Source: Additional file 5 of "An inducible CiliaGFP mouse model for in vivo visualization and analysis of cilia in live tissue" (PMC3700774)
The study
The authors made a mouse in which Cre recombinase switches on a cilium-localised receptor fused to GFP (Sstr3::GFP) from the ROSA26 locus, and test its use for viewing cilia in fixed tissue, live explants and living animals.

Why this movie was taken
It is part of the intravital kidney imaging, in EIIa Cre; CiliaGFP mice with mosaic label activation. The kidney of an anaesthetised mouse (tribromoethanol, then isoflurane) is exposed through a dorsal incision and imaged on a coverslip at 37°C by spinning disk confocal microscopy. According to the caption, the recording covers a tubule before and after the animal dies; the time of death is not stated. Green is Sstr3::GFP, marking primary cilia; there is no other stain. Single panel. Shown at 11 frames per second; the real frame interval for this file is not stated and no clock is printed. Scale bar 14 µm, seen in the last frame.

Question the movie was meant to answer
How do primary cilia in kidney tubules behave and lie, and does this depend on the animal being alive?

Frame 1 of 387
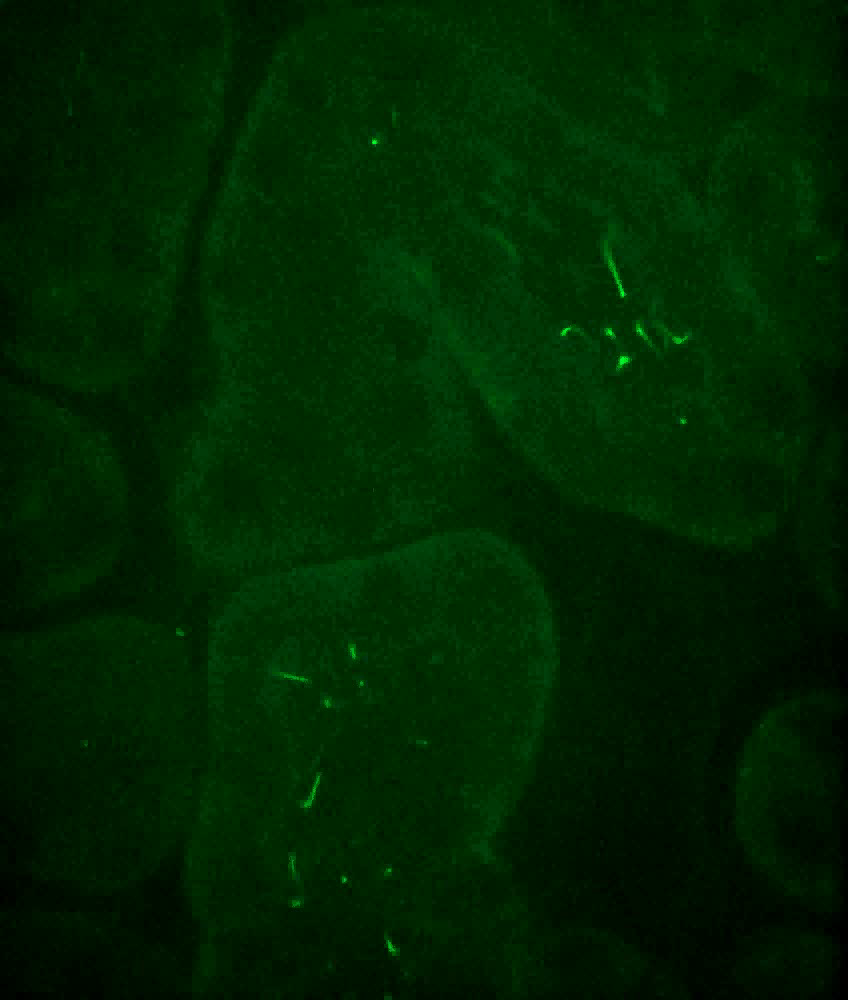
These are kidney tubules, each a tube of epithelial cells around a fluid-filled lumen. A typical tubule cell carries one primary cilium, a non-motile microtubule rod in its own membrane, projecting from the apical surface into the lumen. Sstr3, a receptor that is trafficked to that membrane, carries GFP there and makes the cilium visible. In a living kidney, blood pressure drives filtration in the glomerulus, and the resulting urine flow can bend these passive rods. Cilia in cultured kidney cells respond to bending with calcium signals, though the role of this in vivo is debated. Death removes blood pressure and so should stop filtration, testing whether flow holds the cilia in their posture.

The labelled cilia lie inside the tubules, well away from the basal edges outlined by faint background signal, as expected for apical structures reaching into the lumen. In the lower tubule several extend roughly along its axis, though one lies across it; in the upper tubule one is long and nearly straight while its neighbours are hooked. The dots are probably cilia seen end-on or cut by the optical section. Unlabelled stretches fit mosaic Cre activation, but cilia out of focus would also be missed. The animal is presumably alive, but one frame cannot show whether bent cilia are being pushed by flow.

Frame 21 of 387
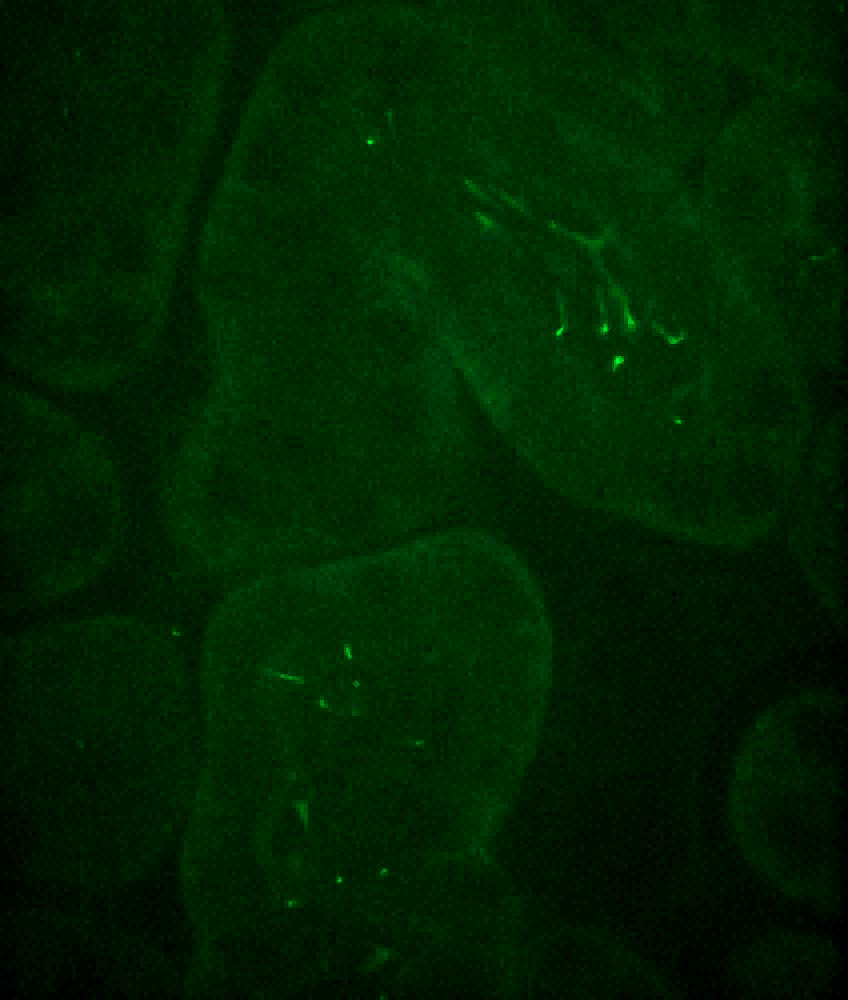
Pulses of tubular fluid are probably pushing the cilia over and letting them spring back, about seven times in this short interval. In the upper tubule the bright points at the cluster's cilium bases barely move, while their shafts go from low hooks to standing side by side, pointing toward the tubule's far limb. They fall back within a frame or two and are pushed over again, on average every third frame. The long cilium just above the cluster pivots with them about its faint end, its bright free tip sweeping from the cluster toward the far limb. More cilia farther up the lumen swing the same way.

In the lower tubule some shafts tilt, shorten or leave focus at the same moments, while the one lying across the tube hardly changes, perhaps because it is sheltered. Tissue motion does not explain this, since the tubule outlines stay put during most swings. One exception stands apart: about midway the kidney jerks sideways by about half a micrometre and back, briefly bringing deeper cilia into view, which looks like a single breath. The swings run on through it at their own faster pace, so a heartbeat pulse is a likelier driver than breathing. Feedback control of filtration seems too slow (about 0.02-0.05 Hz in rats, PMC2670312), although the frame interval here is unknown.

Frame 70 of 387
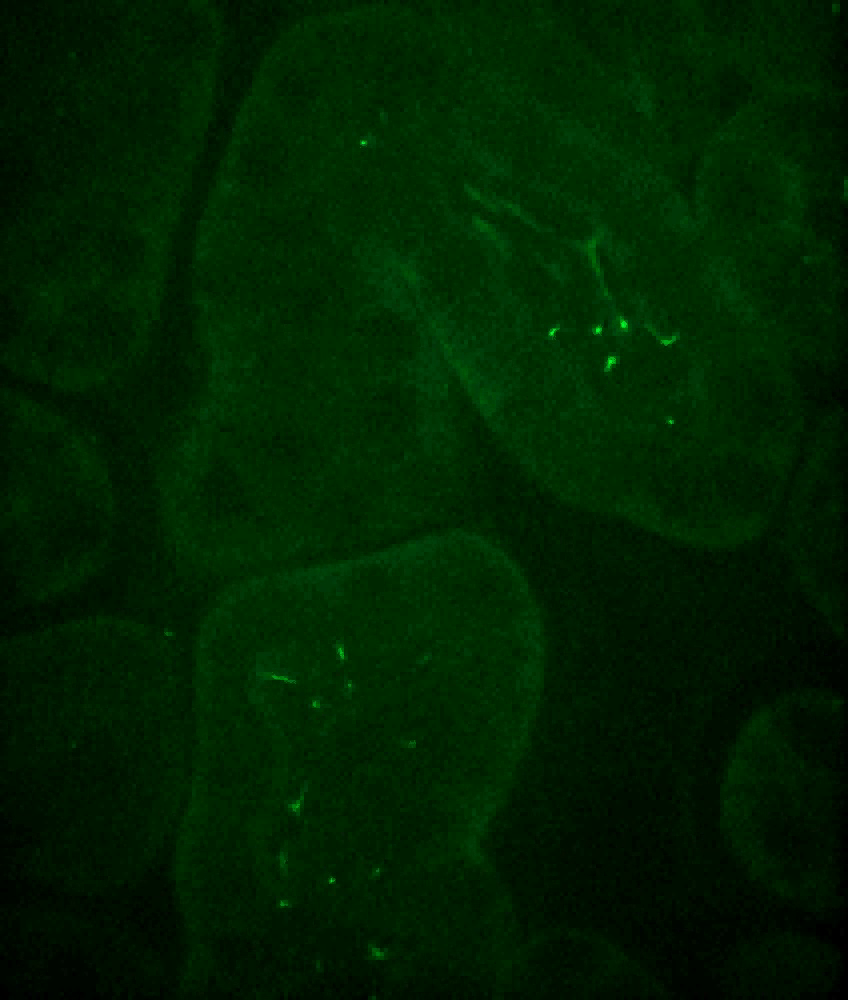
The fluid in both tubules is driven by a regular, shared pulse, because the cilia return again and again to the same two postures, about seventeen times in this interval. In the upper tubule the cluster's shafts stand toward the far limb, drop into sideways hooks and stand again, while their bases stay anchored. The cycle takes about three frames at first and about two and a half later. In the lower tubule a long cilium extends along its axis whenever the upper shafts are hooked, and shortens or leaves focus in the same frames in which they stand. This near-perfect matching points to one driver, probably the heartbeat acting through filtration pressure, or to two loops of one nephron.

Many frames hold forked, doubled or half-faded shafts. These views recur throughout, so they are not a new stage but cilia caught in both postures, or between them, within one exposure. Swinging is therefore fast compared with the recording, and the true rhythm could be faster than the one seen. The return stroke could be elastic recoil or reversed flow. The tubule outlines hardly move with the swings; the one small tissue shift comes while the cilia are hooked. Continued regular swinging suggests that the heart is still beating.

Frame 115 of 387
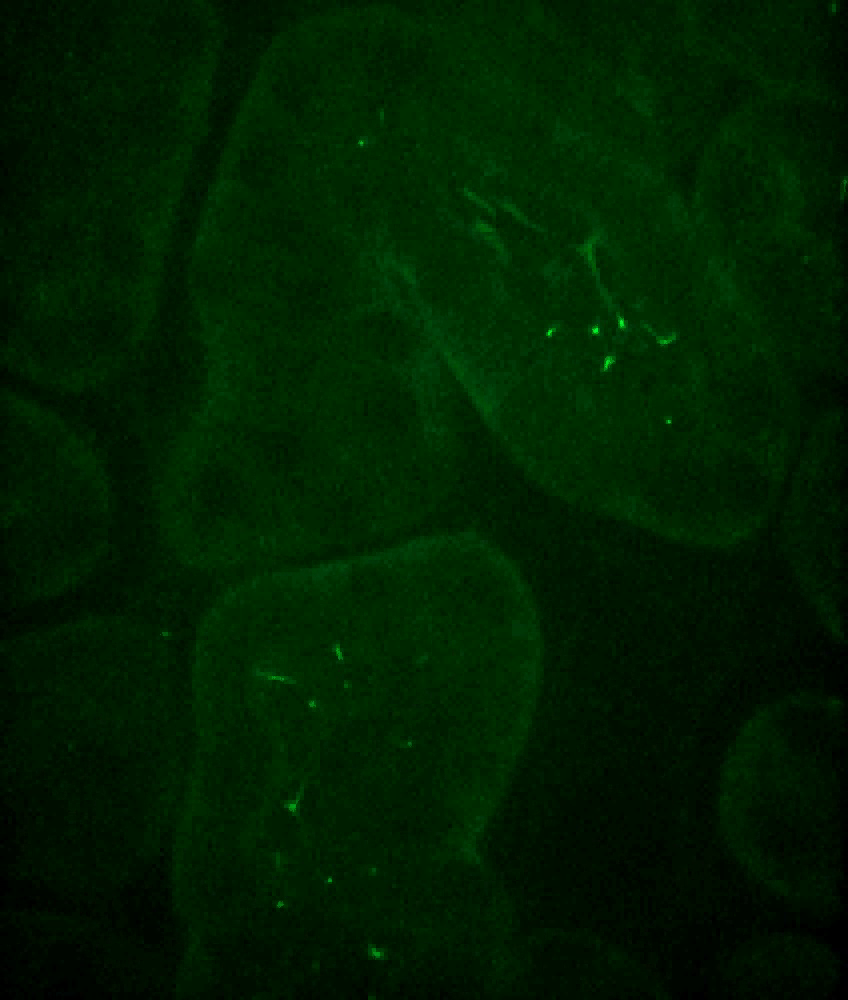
The pulse goes on without a pause: the cilia of both tubules swing about nineteen more times, roughly once every two and a half frames. In the upper tubule the long cilium above the cluster shows the stroke best. It pivots about its faint upper end, so that its bright free tip points toward the cluster, then toward the far limb, then back. Its forked views are probably both positions caught in one exposure. The cluster's shafts stand in the same frames, a little fainter than before, and the three cilia farther up are drawn toward the far limb at the same time.

A swing this wide could mean that the fluid reverses. It could equally be a one-way push against a cilium that naturally rests leaning toward the cluster and recoils after each pulse, which would need only pulsatile flow. In the lower tubule the long cilium keeps shortening in the frames when the upper shafts stand, so both tubules still answer one driver. From other accounts of this mouse, renal cilia lie flat under strong flow but move back and forth together when the heart rate is reduced (PMC3700750). The swinging here fits such a slowed circulation, and shows no sign yet that death has stilled the fluid.

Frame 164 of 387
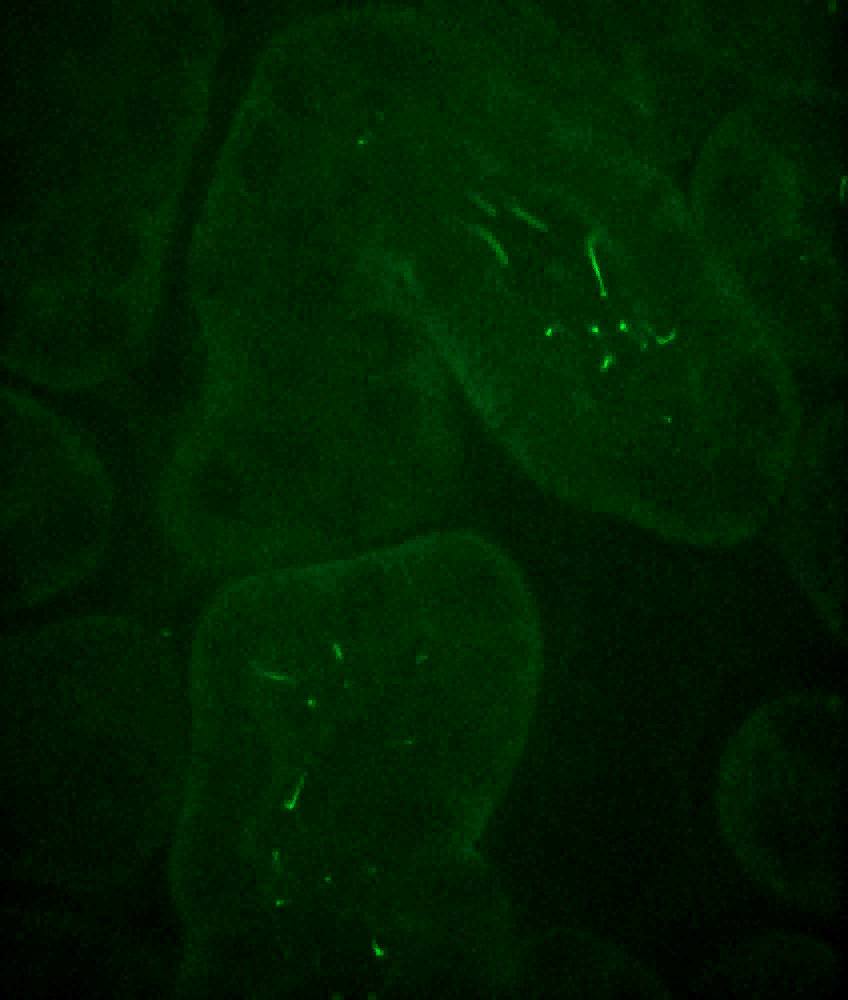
The shared pulse that was swinging the cilia fails in this interval, and the two tubules fall silent separately. At first the swings continue, about nine more in the upper tubule, weakening toward the end; then its cilia settle. The lower tubule's long cilium gives one more clear swing on its own a few frames later. After about a dozen quiet frames the upper cilia alone are thrown over again: the cilium above the cluster bends sharply toward the far limb and two cluster shafts stand, while the lower tubule does not react. Within about four frames they spring back, and both tubules then stay still to the end.

The resting cilia closely match one extreme of the earlier swing: the cluster in low hooks, the cilium above it a single rod leaning toward the cluster, and the lower tubule's long cilium fully extended along its axis. That posture is probably their own unloaded shape, and the earlier swings mostly a push in one direction followed by elastic recoil, without any need for reversed flow.

This is the strongest sign so far of death, or at least of a heart too weak to drive filtration. The late burst could be a last beat or a local release of pressure; its confinement to one tubule argues against movement of the whole kidney. A steady flow too weak to bend cilia could persist.

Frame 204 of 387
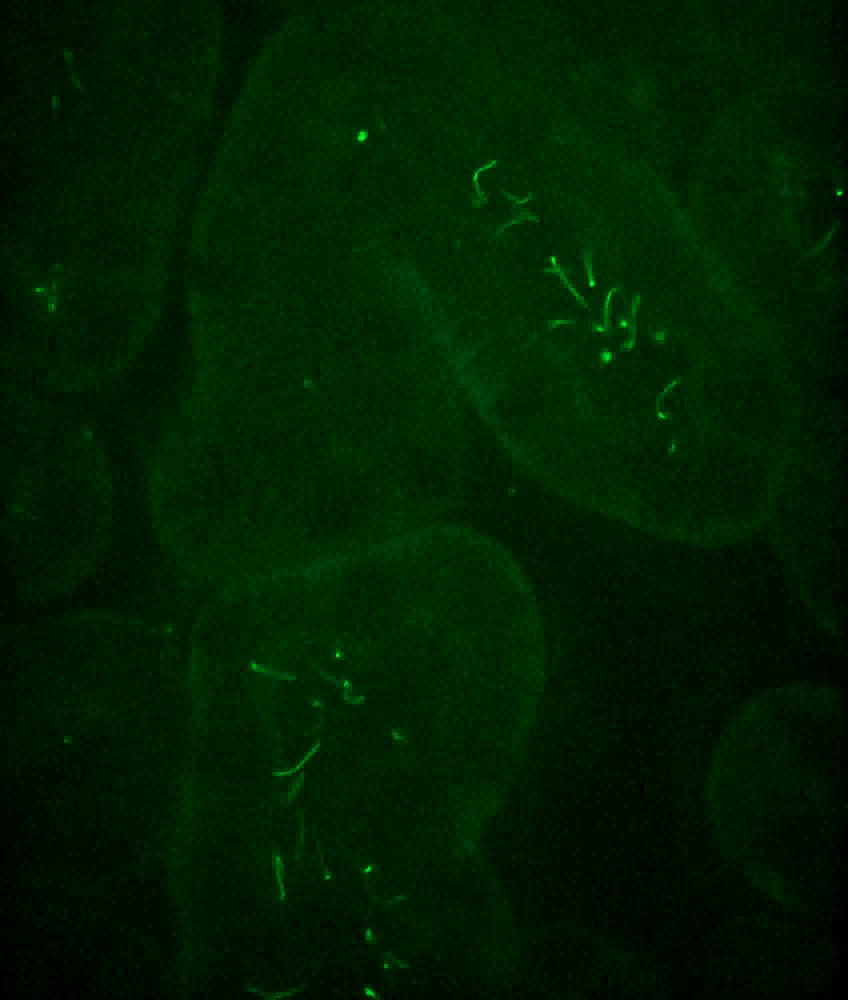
The cilia no longer swing at all: through this interval none makes the frame-to-frame stroke seen earlier, so pulsatile flow in these tubules has apparently stopped. The cluster keeps its sideways hooks. The cilium above it and the three farther up change only slowly, one shrinking to a bright point while faint new shafts begin to show. This gradual change across the field fits the tissue slipping slowly through the focal plane better than it fits flow.

Near the end the same process runs quickly. Over about three frames, with intermediate views in between, many more cilia appear in both tubules and in neighbouring ones, while the tubule edges fade but stay nearly in place. Cilia cannot assemble and load Sstr3::GFP across several tubules at once, and the continuous passage argues against a cut, so the plane of view moved in depth, either because the tissue shifted or because it was refocused. Some of the cluster's bases remain recognisable. The upright, curved shafts now beside them are largely parts of cilia that lay out of focus before, not cilia newly pushed upright. They point in different directions, as expected without a shared flow, although a change of plane alone could reveal such variety.

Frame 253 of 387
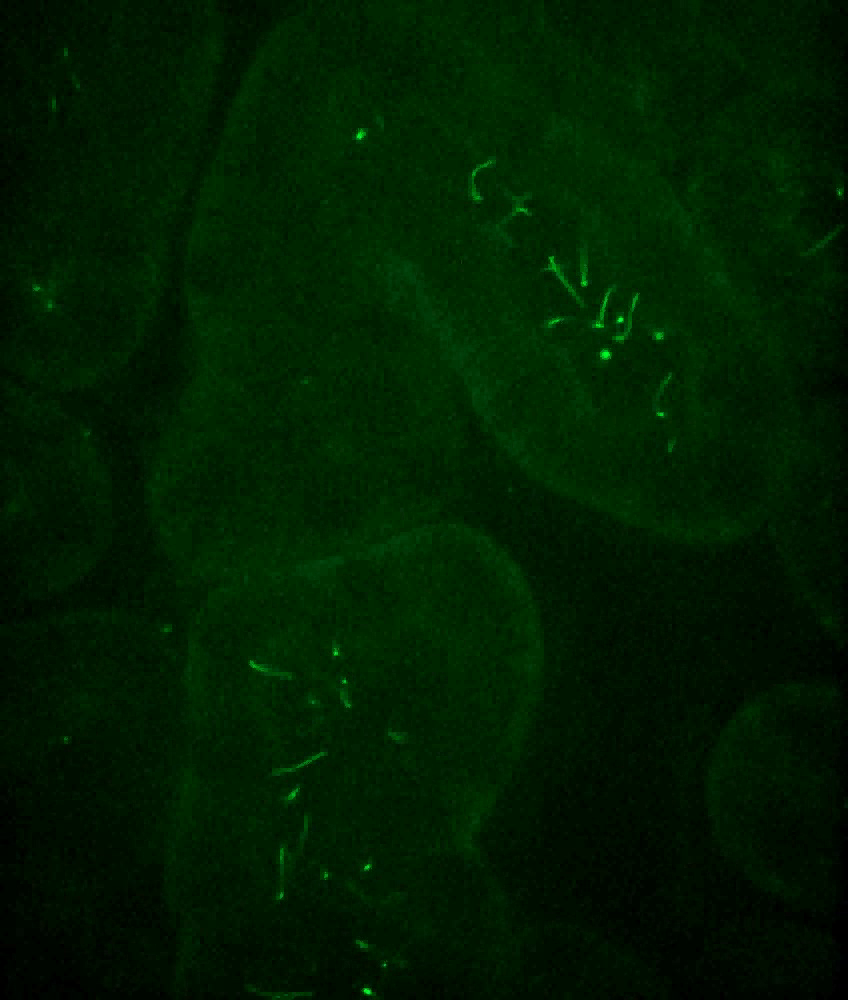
The tubular fluid stays quiet, and the cilia hold the postures they have without flow pulses. Early in the interval the long cilium above the upper cluster shortens and looks crossed, and its neighbours' shafts change shape, but this is probably a small shift in depth rather than a push. It builds over several frames and reverses over about ten, whereas the earlier pulses swung cilia within a single frame, and the same short, crossed view appeared while the plane of view was deepening. The bright bases stay in place, and the shafts return almost exactly.

In the lower tubule, change is slower and one-way. A curved, oblique cilium straightens and turns by about 20 degrees toward lying across the tube, a small hook opens and another shaft shortens to a compact rod. Tissue outlines stay steady meanwhile. These cilia may be relaxing as pressure falls and the tubule settles, though slow tilting of the tissue could change their projection too.

The cilia now rest pointing in different directions, even among neighbours, so their posture probably reflects their own shape and anchorage. The continued absence of pulses in both tubules fits a stopped or failing circulation.

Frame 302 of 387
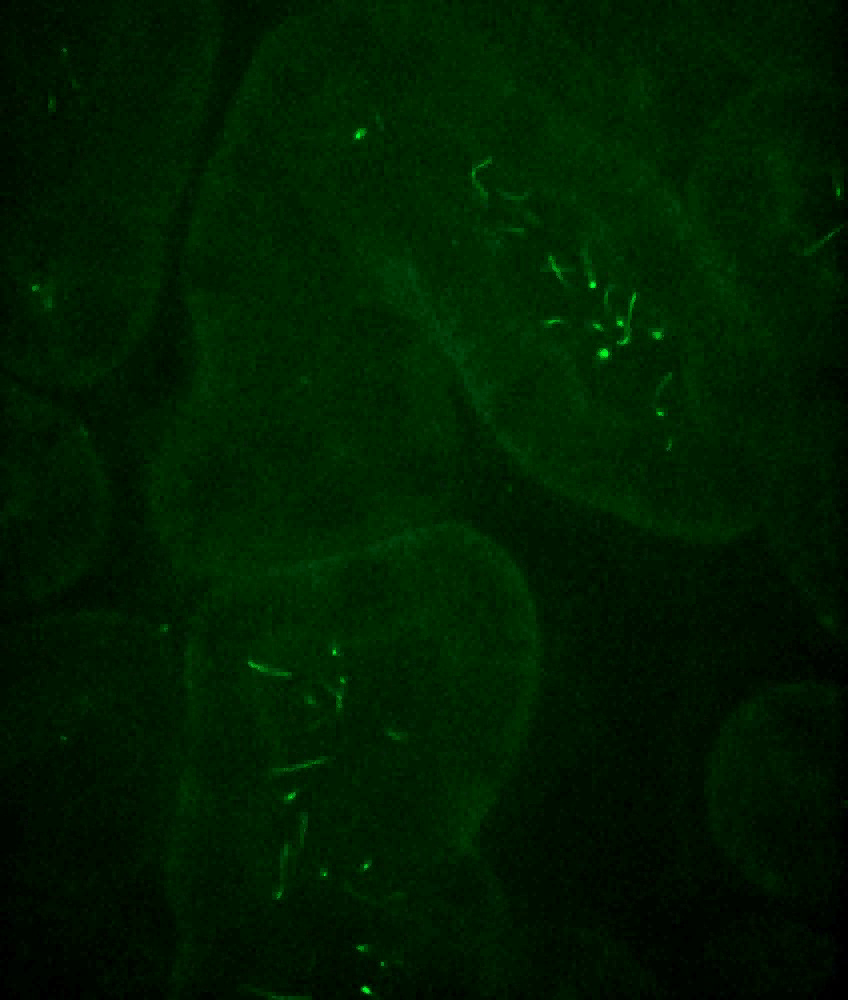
The cilia stay still for almost the whole interval, so no pulse of tubular fluid returns. In the upper tubule they hold their postures until the last few frames. Then the long cilium above the cluster shortens into a crossed shape and one cluster shaft fades, step by step over about four frames, while cilia in the lower tubule dim at the same time. The cluster's bases barely shift. This repeats the slow change seen early in the previous interval, and its gradual onset in more than one tubule fits a small change of depth better than a push on the cilia, which earlier turned them over within one frame. It therefore gives no evidence that the circulation has resumed.

In the lower tubule, the once-oblique cilium finishes turning until it lies nearly across the tube, a further change of only some 5 to 10 degrees. The turn is slowing, as expected if the cilium or the tubule wall is relaxing toward a resting state after pressure has gone, although slow settling of the tissue would look alike. It cannot be a shared flow, because neighbouring cilia do not turn with it in one direction.

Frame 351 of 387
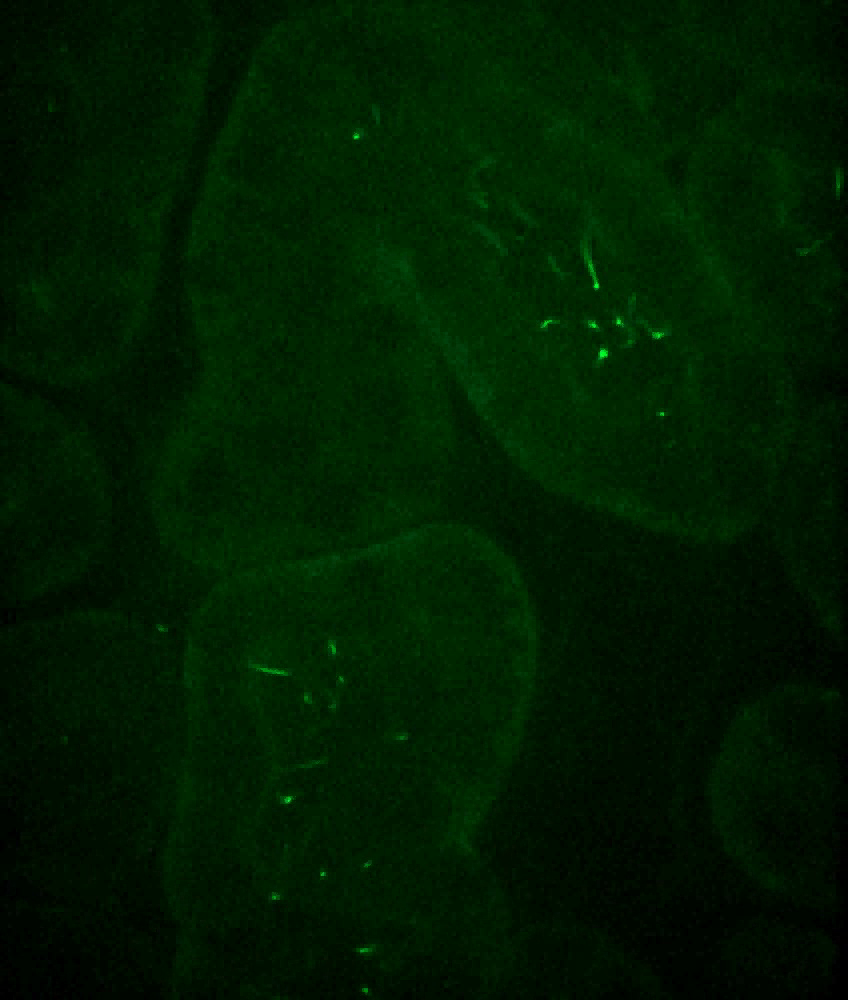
The cilia are not being bent in this interval; the kidney tissue and the thin optical section are moving relative to each other in depth. First the small excursion reverses, and the crossed cilium above the upper cluster becomes a longer rod again. Then the plane goes further in: the cluster's bases blur while other cilia sharpen in the upper tubule, in the lower tubule and in a neighbour. Next it comes back over about ten frames. Cilia dim or shorten together in both tubules and the neighbour, tubule edges sharpen, the cluster reverts to bright points with low hooks, and the cilium just above it shows its long shaft again. The deeper cilia partly reappear once, then fade.

No flow in one tubule could do this in several at once. Each excursion takes ten frames or more, so it resembles slow settling of the tissue or refocusing by hand; slow breathing cannot be ruled out, but no sideways jerk like the early breath-like one accompanies it. As the section passes through these depths it never shows the posture of the pulsing cilia, with thin shafts standing in a row and the upper rod turned toward the far limb. That supports real bending earlier and none now. The lower tubule's crosswise cilium keeps its angle to within about 10 degrees, so its slow turn has ended. None of this marks the time of death.

